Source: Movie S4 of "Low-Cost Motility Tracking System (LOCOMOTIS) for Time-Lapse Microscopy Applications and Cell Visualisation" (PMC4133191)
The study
The authors build a time-lapse system from inexpensive inverted USB digital microscopes with an external LED light, custom capture software and a heated chamber, and try it on several cell types, using open-source software for tracking.

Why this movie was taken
It is one of four cell-tracking recordings. It films primary hemocytes (immune cells) from the freshwater snail Biomphalaria glabrata. The hemolymph was diluted 50% in snail saline and the cells settled for 30 min at 27°C before filming. The caption calls these cells "spread", which we take to be the condition in which they attach to an uncoated plate; another recording uses poly-L-lysine. No fluorescent marker or chemoattractant is used. Single panel, 8-bit grey, stabilised in ImageJ; background lighting may be uneven. One image per minute for 1 h (60 frames). No scale bar; at the tracking magnification the 640-pixel width is about 0.99 mm (about 1.5 µm per pixel).

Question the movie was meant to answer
Can this system follow individual hemocytes on this surface, and how do they move over an hour?

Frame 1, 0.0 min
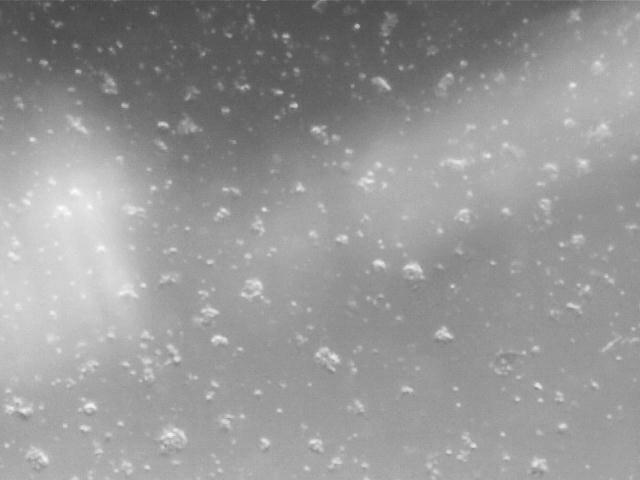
These are hemocytes, the circulating immune cells of the snail *Biomphalaria glabrata*, taken out of the hemolymph and allowed to settle on what is probably uncoated plastic. In the snail they patrol the blood and tissues, engulf microbes and encapsulate invaders such as schistosome larvae. From other work, plated hemocytes are mostly large adherent cells about 35 µm wide that push out long pseudopodia, called hyalinocytes there and granulocytes by some authors; small blast-like cells near 8 µm, and most granular cells, stay round and adhere poorly [PMC9484523]. Crawling requires both actin-driven protrusion at the front and release at the rear, so a strongly spread cell may move slowly. With no chemoattractant supplied, the hour of filming tests spontaneous motility, although signals between the cells remain possible.

After 30 minutes of settling, the population is already mixed. Many compact bodies roughly 10 µm or less across, probably rounded or blast-like hemocytes with some debris, lie among larger, irregular ones about 25–45 µm wide. The larger ones could be spread adherent hemocytes or small clumps of cells; unlabelled contrast at this resolution cannot separate them or show which are granulocytes. A few faint, flat outlines suggest thinly spread cells. Most hemocytes lie scattered, with clear substrate around them, so there is room to migrate. One frame cannot show which are firmly attached or moving.

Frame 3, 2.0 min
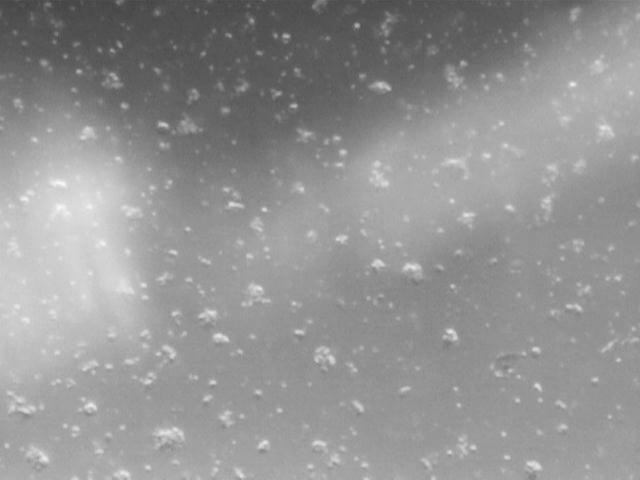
Some hemocytes are already crawling and changing shape. One cell near the bright patch covers roughly 20 µm in two minutes, about 10 µm per minute at the estimated scale. A second goes a similar distance and comes to lie beside a neighbour, becoming elongated as it gets there. Others move in different directions while small bodies around them hold their places, so flow or residual image drift is an unlikely cause. Contact with the neighbour could be chance; it does not show attraction.

Several larger, irregular bodies rearrange their outlines within a minute with little net travel, and one near the centre of the field loosens from a compact mass into separate lumps. Probably actin is pushing out new edges while myosin contraction pulls others in, and cells advance only where adhesions at the rear also let go. Looser cell clumps could look similar. Many compact bodies stay put, so motility is uneven across the population, consistent with a mix of active spreading cells, quiescent cells and debris.

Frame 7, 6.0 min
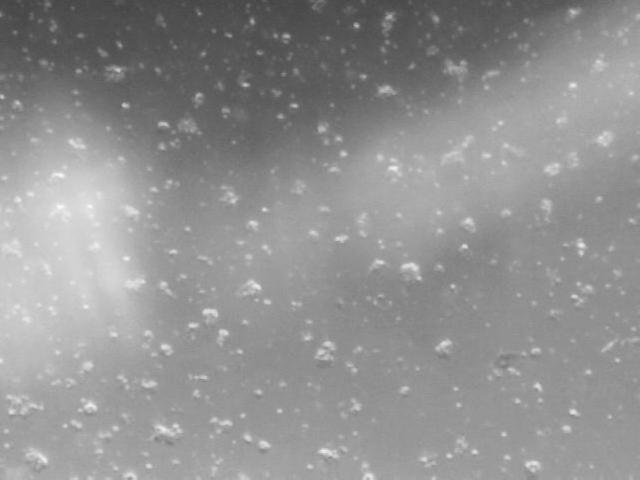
Hemocytes keep crawling independently, and motility and shape change now look coupled in at least one cell. Near the centre of the field, a star-shaped, spread cell draws in its projections over about two minutes and travels as a compact body. It covers roughly 30 µm in four minutes, about 7 µm per minute, and ends beside a row of small bodies that stay put. Probably myosin contraction and release of rear adhesions let it round up and advance, although approach to those bodies could again be chance.

The loosening mass noted earlier crawls about 25 µm as a bar-shaped body with a small round companion, while a second small round body shifts only about 10 µm and is left behind. That second body was already separate at the start, so a hemocyte leaving a neighbour explains this as well as a clump coming apart. A branched hemocyte beyond it instead extends a process while its main body moves little, so protrusion alone does not carry a cell forward. Others move about 20 µm in different directions, suggesting no shared cue.

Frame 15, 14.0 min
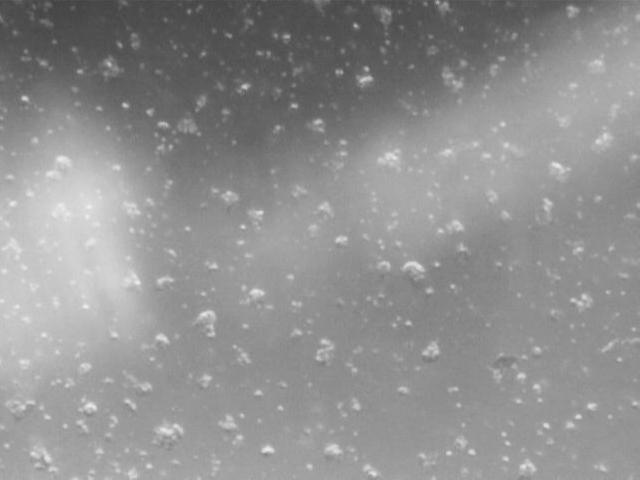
Hemocytes are still arriving while others crawl and touch. Two bodies come in blurred, above the focal plane, then sharpen: one drifts in and reaches the surface by 7 minutes, the other appears at 8 and is a compact hemocyte by 9–10. Settling from the fluid is therefore unfinished. Among attached cells, one travels about 35 µm in eight minutes, roughly 4–5 µm per minute, and another covers about 20 µm.

Contacts also build up. Near the centre, the bar-shaped hemocyte noted earlier stretches a process away from the small body it had left, pulls back, then moves about 20 µm toward it and touches it by 14 minutes, so that contact is being remade. Elsewhere a large hemocyte takes on a small body by 8 minutes and a second, neighbouring cell at 11, and stays joined to it through 14. Probably surface adhesion holds them; overlap or early engulfment cannot be excluded. Another cell fans out, shifts slightly, then becomes compact again, and the branched hemocyte noted earlier has drawn in much of its process. Protrusion is therefore reversible, probably through alternating actin assembly and myosin-driven retraction, and the movers show no common heading.

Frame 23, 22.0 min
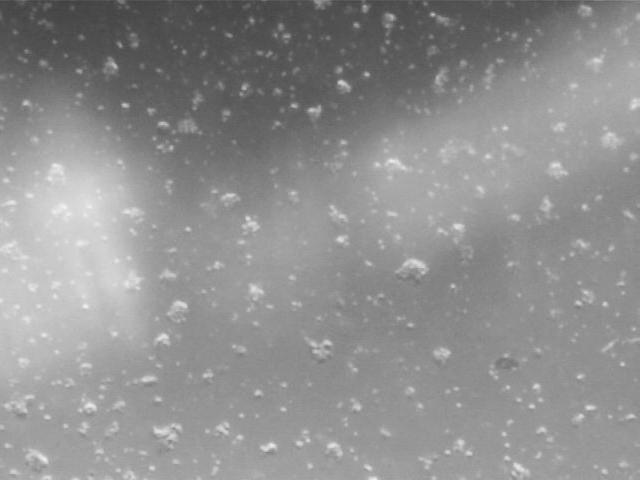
Hemocytes that have joined can still crawl. The pair that met at 11 minutes now travels about 45 µm as one body, near 6 µm per minute, becoming compact as it goes, so contact has not anchored it. Either the two pull together or one has absorbed or carries the other.

Another lasting contact forms near the field centre. A large hemocyte and a smaller rounded one stay clearly apart until 17 minutes; the smaller then crawls about 25 µm in three minutes, extending toward the larger, and touches it at 20. By 22 they make one broad mass about 45–50 µm wide. The larger partner hardly moves, so the smaller one closed the gap. Adhesion and early aggregation are likely; engulfment or overlap remains possible. Hemocytes are known from other work to gather in layers when they encapsulate parasites [PMC6281880], but no target is visible here.

Another cell covers about 30 µm, and one near the centre grows side lobes while staying close to its place. Protrusion and net migration therefore remain separable, probably depending on whether adhesions at the rear let go.

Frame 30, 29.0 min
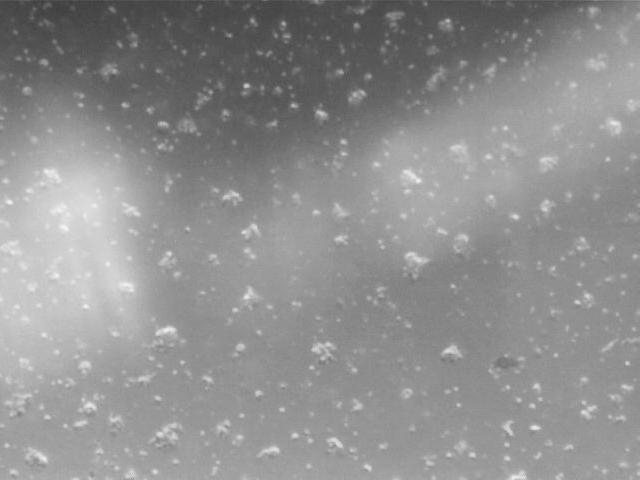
Hemocytes keep joining, and one contact comes apart. The travelling body that had joined neighbours earlier crawls about 25–30 µm toward a smaller rounded cell that hardly shifts; they touch by about 26 minutes and form one broad mass from 27 through 29. In the contact near the centre the smaller partner moved, so either can close the gap, and one moving hemocyte can gather several bodies in turn. Adhesion seems likely, but random crawling in a crowded field could produce such meetings, and overlap or engulfment cannot be excluded.

The bar-shaped hemocyte that touched a small round body at 14 minutes instead crawls about 35 µm away by 29 and leaves it in place. Touching is therefore not always binding, and that body was not engulfed.

The mass formed around 20 minutes stays together but changes from a broad dome to a narrower, branched outline, so joining has not stopped its edges remodelling. Two other hemocytes travel roughly 25–30 µm at about 4 µm per minute, one rounding up from an elongated shape. A lobed cell spreads into a three-armed form with little net travel, probably because its adhesions still anchor the body as actin extends the arms.

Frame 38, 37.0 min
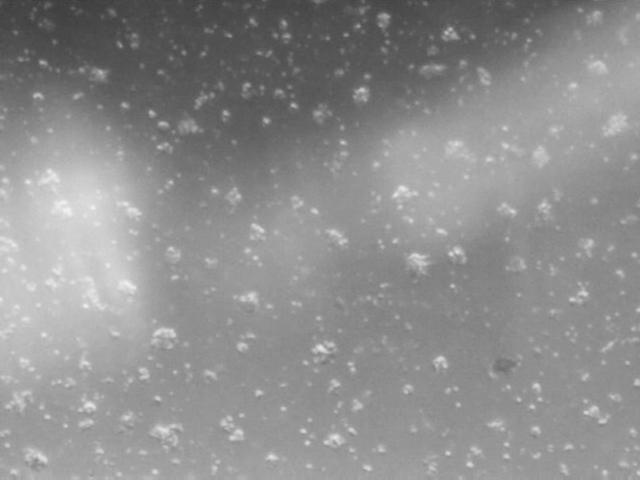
Hemocyte contacts keep accumulating, and two nearby joinings differ in tempo. Near the field centre, one irregular hemocyte shifts about 15 µm toward a smaller, nearly fixed body by 32 minutes. The smaller body shows short processes of its own, so it is probably a live cell and not debris; the two meet at 33–34 and form one slanted mass through 37. Farther along, the hemocyte that settled out of the fluid at 8–10 minutes makes little net progress until 34, then closes a roughly 30–35 µm gap to a small, nearly stationary body and touches it at 35–36. A late arrival can thus crawl and join. Probably a protrusion catches the neighbour and adhesion holds as myosin pulls the cell in, but chance meeting, overlap or engulfment remain possible.

Between these pairs, the mass made when two bodies met at 20 minutes barely travels but extends finger-like projections on one side by 36–37 minutes, so a joined clump also protrudes without moving on. Two other large hemocytes each shift about 20–25 µm over the eight minutes, near 3 µm per minute, slower than the early fast crawlers. Crawling, reshaping and contact thus continue side by side, without one shared direction.

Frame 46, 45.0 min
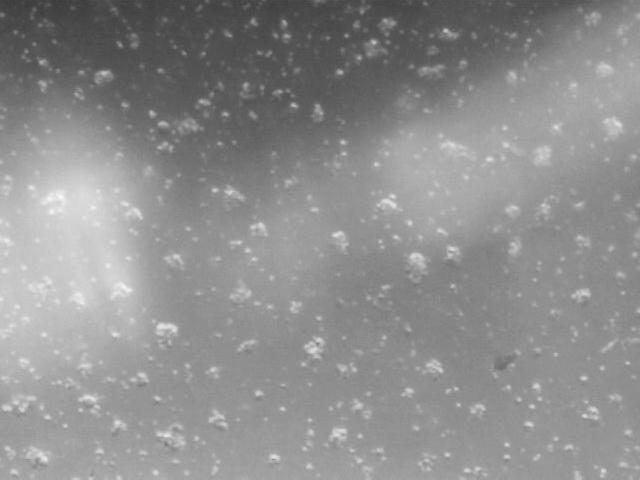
Fast crawling persists in a few hemocytes. One large cell in the darker part of the field travels about 70 µm in eight minutes, near 9 µm per minute, and ends among small bodies. Another covers about 40 µm at roughly right angles to it, changing from elongated to compact, while another moves about 30 µm the opposite way. These headings still argue against a shared cue. They are exceptions: the typical larger body shifts net less than 1 µm per minute.

The clump formed at 20 minutes has drawn in its fingers and become a denser dome by about 41 minutes without moving, so those protrusions probably never gained enough grip to pull it forward. Its footprint is now about 600 µm², close to that of the larger partner alone before contact. Tight packing under contractile tension would do this, and so would engulfment; unlabelled cells cannot tell them apart. The two joinings on either side of it persist and also become more compact. Another hemocyte rounds up by 41–42 minutes, then spreads out again in place. In the bright patch, two hemocytes come together by about 42–44 minutes.

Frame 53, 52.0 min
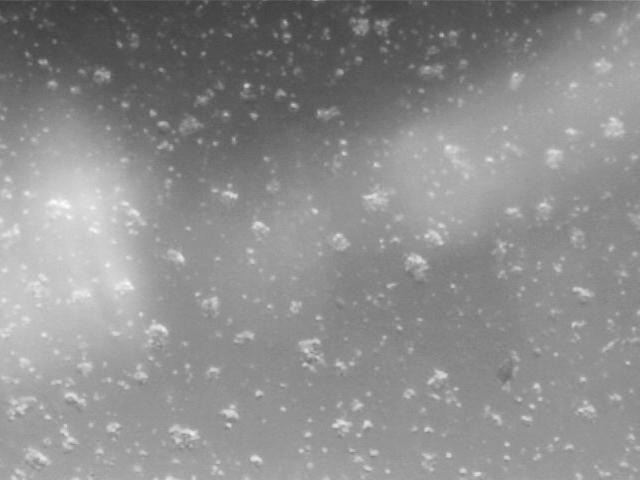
A hemocyte now joins another by arriving from the fluid and not by crawling. A blurred body, first seen above the field at 44 minutes, drifts nearly straight at about 70 then 50 µm per minute, sharpens at 47 and merges at 48 with an attached hemocyte near the centre, whose outline broadens. That speed is far beyond any crawler here and falls as the body nears the surface, so slow flow in the fluid probably carried it as it sank. Adhesion probably caught it; landing there could be chance.

Attached cells keep crawling in different styles. One loosely spread hemocyte travels about 50 µm in seven minutes, near 7 µm per minute, and keeps an irregular outline until it becomes more compact at the end, so rounding up is not required for fast travel. Another shifts quickly by roughly 20 µm between 46 and 47 minutes, then slows and settles against a small body. That would fit adhesions letting go under built-up myosin tension, although one image per minute cannot show the release itself.

The clump formed at 20 minutes extends ragged edges around 49–51, then narrows at 52 with little net travel, so its earlier retraction was temporary and its body is probably still anchored.

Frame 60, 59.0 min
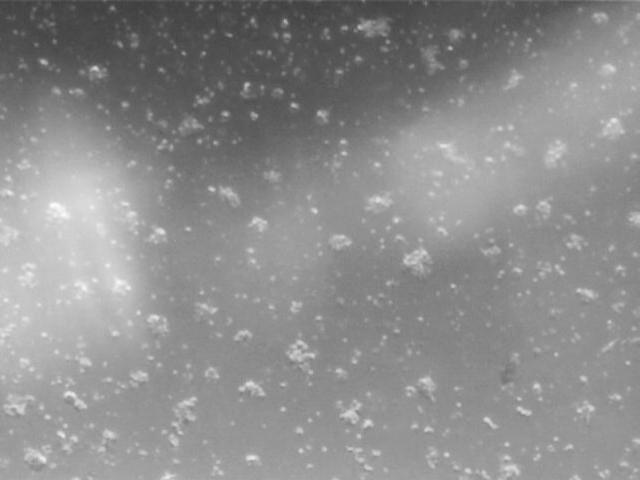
Hemocytes finish the hour still crawling and still gathering into larger masses. Below the field centre, one travels about 50 µm in seven minutes, near 7 µm per minute, toward a small, nearly fixed body; it reaches it around 57–58 minutes and lies joined to it at 59. Another moves about 45 µm along a different heading without visibly joining anything, so crawling does not always end in contact. In the dark part of the field, the cell that had made the 70 µm run meets a neighbour at 54–55 minutes and the two become one broad mass.

Near the centre, the hemocyte that had made the quick shift at 46–47 minutes crawls on to the clump formed at 20 and touches it at 55, and by 56 they are one mass of at least three bodies. Its footprint jumps from about 740 to 1,200 µm², then shrinks to about 940 by 59, again compacting after contact. Adhesion is the likely link, but overlap or engulfment remains possible.

A broad hemocyte or clump moves about 35 µm, stretches out and leaves a lump behind, perhaps because its rear adhesions release late or because a member is lost. The typical larger body shifts net about 0.9 µm per minute, much as it has since about 8 minutes, after a livelier start. With no shared heading the crawling looks spontaneous; attraction between cells remains unproven.

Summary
Snail hemocytes are immune cells that attach to a surface, extend actin-rich protrusions and, from other work, crawl when rear adhesions release. Here they were already crawling by 2 minutes and still crawling at 59. The fastest went about 5–10 µm per minute, but the typical larger body shifted net only about 1 µm per minute, and only about one in ten reached 3. No heading was shared. Many small bodies, probably rounded cells and debris, stayed in place; over a third of them were still at the same spot after an hour. Shape and travel were only loosely linked. A star-shaped cell drew in its projections and moved as a compact body by 6 minutes, yet another travelled while irregular from 45 to 52. Lasting contacts formed at 11, 20, 26–27, 33–36 and 55 minutes. One mass joined at 20 stayed put, protruded and retracted, and took in a further hemocyte at 55; another, joined at 11, kept crawling and gathered one more cell. Not every contact held: one hemocyte touched a small body at 14 and had left it by 29. Hemocytes also arrived from the fluid at 7–10 and 48 minutes. Adhesion is the likely cause of joining, but overlap or engulfment remains possible.

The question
Partly. Larger, isolated hemocytes can be followed from frame to frame: examples include the 35 µm path from 6 to 14 minutes, the 70 µm path from 37 to 45, and the 50 µm path from 52 to 59. These show uneven, apparently spontaneous crawling in different directions. Median net speed of the larger bodies fell from about 1.3 to 0.9 µm per minute within the first 10 minutes and then held, while the fast minority persisted. Stationary small bodies argue against flow or drift at the surface, although floating cells do drift above it. Tracking becomes ambiguous when cells meet, as at 20, 33 and 55 minutes, or lie in the bright and dark patches, and a track can change from one cell to a clump. In the companion poly-L-lysine movie, the large dark bodies moved less, near 0.6 against 0.9 µm per minute by the same measure. That is one plate each with different contrast, so it hints at, but does not prove, an effect of the surface.

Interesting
First, hemocytes repeatedly join small, nearly fixed bodies (32–36 and 57–59 minutes). This could be adhesion, scavenging or attraction. I am fairly sure of the contacts, unsure of the cause; one such contact reversed, and one of the small partners had processes of its own. Membrane and nuclear dyes at higher magnification, plus comparison with simulated random encounters at the same density, would separate these.

Second, the central clump's footprint grows at each joining and then shrinks, from about 940 to 600 µm² after 20 minutes and from 1,200 to 940 after 55. Contractile packing or engulfment could do this. Confidence in the shrinkage is moderate. Inhibiting myosin, and a membrane dye to count the cells inside, would tell.

Third, cells are still settling during filming. Blurred bodies drift in and sharpen, and the count of detectable bodies rises by roughly a third over the hour while the contrast of fixed ones hardly changes. I am fairly sure of the arrivals, less of the count, since shed fragments could add to it. Washing off unattached cells before filming would test how much of the aggregation comes from the fluid.

Fourth, a faint flat outline in the lower right part of the field fills in as a dark patch by about 22 minutes, then turns and narrows from 45 to 59. The change of shape favours a thinly spread cell over a fixed surface mark, but confidence is low. Phase contrast with a viability and membrane stain would tell.

